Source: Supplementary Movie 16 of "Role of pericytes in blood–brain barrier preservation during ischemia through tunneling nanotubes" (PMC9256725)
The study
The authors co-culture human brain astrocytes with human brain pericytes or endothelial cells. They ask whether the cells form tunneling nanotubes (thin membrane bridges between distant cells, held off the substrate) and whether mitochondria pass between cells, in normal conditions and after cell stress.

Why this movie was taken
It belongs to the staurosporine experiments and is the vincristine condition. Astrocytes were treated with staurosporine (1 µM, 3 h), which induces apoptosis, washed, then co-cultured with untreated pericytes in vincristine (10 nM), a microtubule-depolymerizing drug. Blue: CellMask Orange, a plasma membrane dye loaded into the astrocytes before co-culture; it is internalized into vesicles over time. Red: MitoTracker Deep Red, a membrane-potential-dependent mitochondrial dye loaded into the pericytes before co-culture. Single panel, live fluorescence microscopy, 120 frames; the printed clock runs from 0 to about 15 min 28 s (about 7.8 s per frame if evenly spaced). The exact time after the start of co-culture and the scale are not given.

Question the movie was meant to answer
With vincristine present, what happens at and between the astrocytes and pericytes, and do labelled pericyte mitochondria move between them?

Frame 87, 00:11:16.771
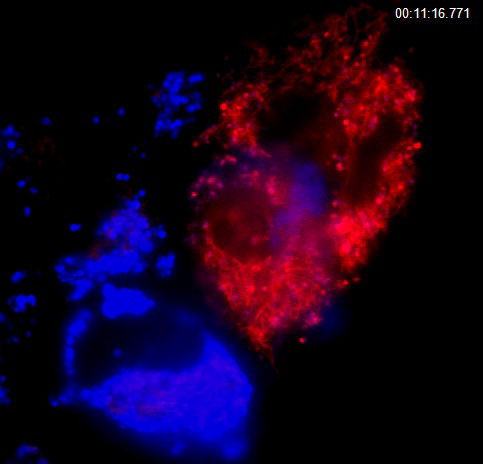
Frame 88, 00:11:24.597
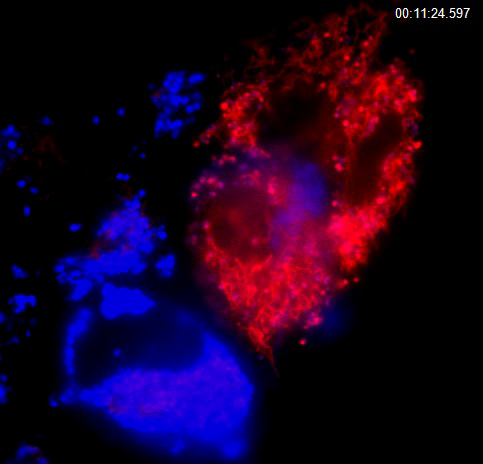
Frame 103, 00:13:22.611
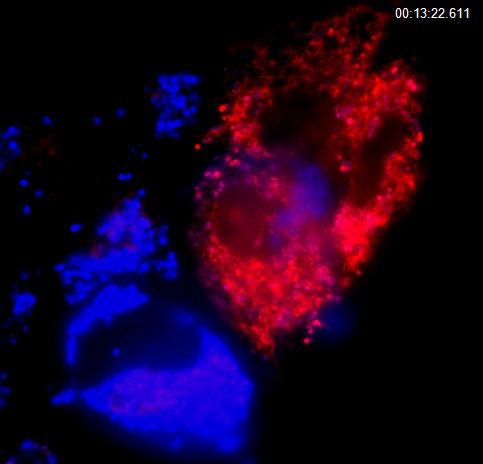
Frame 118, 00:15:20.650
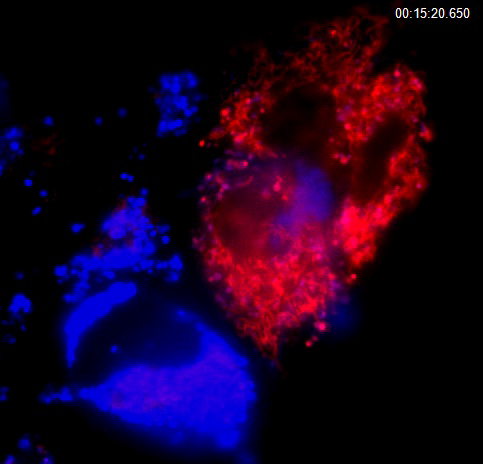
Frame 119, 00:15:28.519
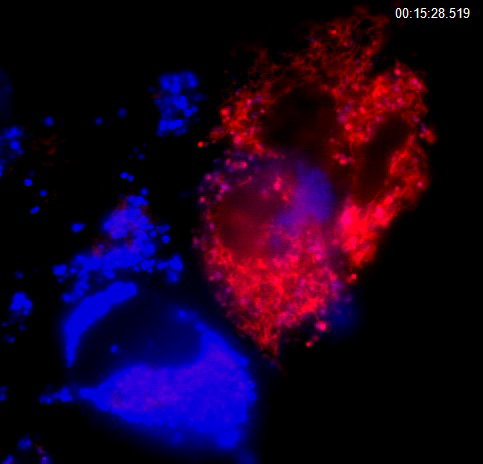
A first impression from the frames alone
Two internalized-membrane bodies join and relax into one smooth crescent. Seen: the large compartment and the beaded crescent come into contact by about frame 98, lose the notch between them by 102-103, and become one smooth tapered band by 115-118. Earlier notes judged the combined area roughly conserved. Known: fused membrane compartments smooth out under tension. Inference: homotypic endolysosomal fusion over a short distance, despite vincristine, in a staurosporine-stressed cell. CellMask is saturated inside the band, so tight packing of separate vesicles is not excluded.

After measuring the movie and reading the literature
Two dye-filled bodies merge beside the nucleus
In one stressed astrocyte, two bodies bright with internalized membrane dye touch and, over about a minute and more, become one smooth crescent around a dark, nucleus-like area; this may be ordinary fusion of internal compartments, but the saturated picture cannot prove that their membranes fused.

The test that would prove membrane fusion, exchange of dye or contents across the join, cannot be run on this movie. Nor can depth or compartment identity be checked. What follows rests on one event in one astrocyte.

In this staurosporine-treated cell, two bodies packed with internalized CellMask lie against a large dark area, probably the nucleus: a thick lump above and a thin crescent on the left. The first reader said they meet, lose the notch and become one smooth band. The pixels agree. The joint has zero width through frame 95, about 5-7 pixels at frames 96-101, 12 at 105 and 16-18 at the end, with the same order at three thresholds. Total projected area stays within about 9% while the thick side shrinks from 1039 to 486 pixels and the rest grows from 505 to 1121.

Simple artefacts do not make the join. The brightness step at frame 88 comes first, a lone dot nearby stays sharp, and artificially blurring frame 95 opens no neck.

Several results cut against the proposed mechanism. The same blur shortens the outline as much as the movie does, so the shortening is no proof of tension. Some area had already shifted towards the crescent before contact, as the lump moved left. The band elongates instead of rounding. The crescent had been part of the lower dye mass until about frames 50-56. Puncta at upper left lose focus. Saturation and a compression square hide the interior.

I put fusion of enlarged endolysosome-like compartments at about 0.5. The main rival, at 0.33, is packed vesicles or dye-rich cytoplasm pushed into the same gap without membrane fusion.

None of five other movies opened shows a clear equivalent, though they were judged by eye and two lose focus. There is only one vincristine movie, so neither drug can be credited.

The paper shows this cell in Fig. 7A2 to make a point about mitochondria and nanotubes, and its last panel precedes the join. Fig. 6 and Supplementary Fig. 4 do not show compartments merging either.

Kissing and complete fusion of late endosomes and lysosomes are established, with proper content mixing. Microtubule disruption is reported to block lysosome coalescence under PIKfyve inhibition, but these bodies were already neighbours and microtubules were not examined in this cell, so there is no real conflict. The event is real and probably ordinary; only its setting is new.

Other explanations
1. Packed separate vesicles or dye-rich perinuclear cytoplasm pushed together without membrane fusion. For: saturation, beaded crescent, its earlier continuity with the lower dye mass, leftward shift before contact. Against: smooth outline and progressive neck widening. Probability 0.33.
2. Sliding or overlap in depth in a widefield image, with focus drift. For: widefield system, upper-left blur, blur shortens the outline. Against: overlap should reduce projected area, which stays constant; blur of frame 95 opens no neck; the dot stays sharp. Probability 0.12.
3. Brightness or compression artefact. The step at 88 precedes contact and the square affects only the interior. Probability 0.02.
4. Plasma-membrane folds, not internal compartments; no transmitted-light channel, so not excluded. Probability 0.03.

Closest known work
Nearest, PMC5026700 (opened, passages): live imaging of kissing and complete fusion of late endosomes and lysosomes in NRK cells. Same: contact followed by joining of endocytic compartments. Differs: two-colour cargo proves mixing there. What is left as new here is only the setting (astrocyte, staurosporine, vincristine) and the crescent shape, from 1 event.
PMC8610251 (opened, passages): lysosome coalescence under PIKfyve inhibition, and says the authors earlier found that microtubule disruption blocked it. Differs: RAW and RPE cells, other drugs.
PMC6331085 (opened, passages): nocodazole leaves small Coxiella vacuoles. Differs: infection, 48 h.
PMC2998430 (opened, passages): live fusion of parasite vacuoles, and cites long contact before fusion lasting minutes. Differs: infected macrophages.
PMC11542918 and PMC8732932: seen only in search listings, not opened.

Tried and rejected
Outline shortening as evidence of tension: rejected, because blurring frame 95 shortens the outline as much or more. My earlier 'pause then jump in half a minute': that minimum lay at the lower tail, not at the joint in question; at the proper joint the neck widens gradually from contact. Threshold 120: bodies already joined by halo at frame 95. Red signal in the band: essentially none, so no labelled pericyte mitochondria. Earlier joining of an upper-left bud (frames 48-96): solidity changed only 0.84 to 0.89, too weak to count as a second event. Peak counting in neighbouring clusters as a no-merge control: unreliable because of saturation. Ridge intensity at the large-body joint: uninformative, at or near saturation from frame 94.

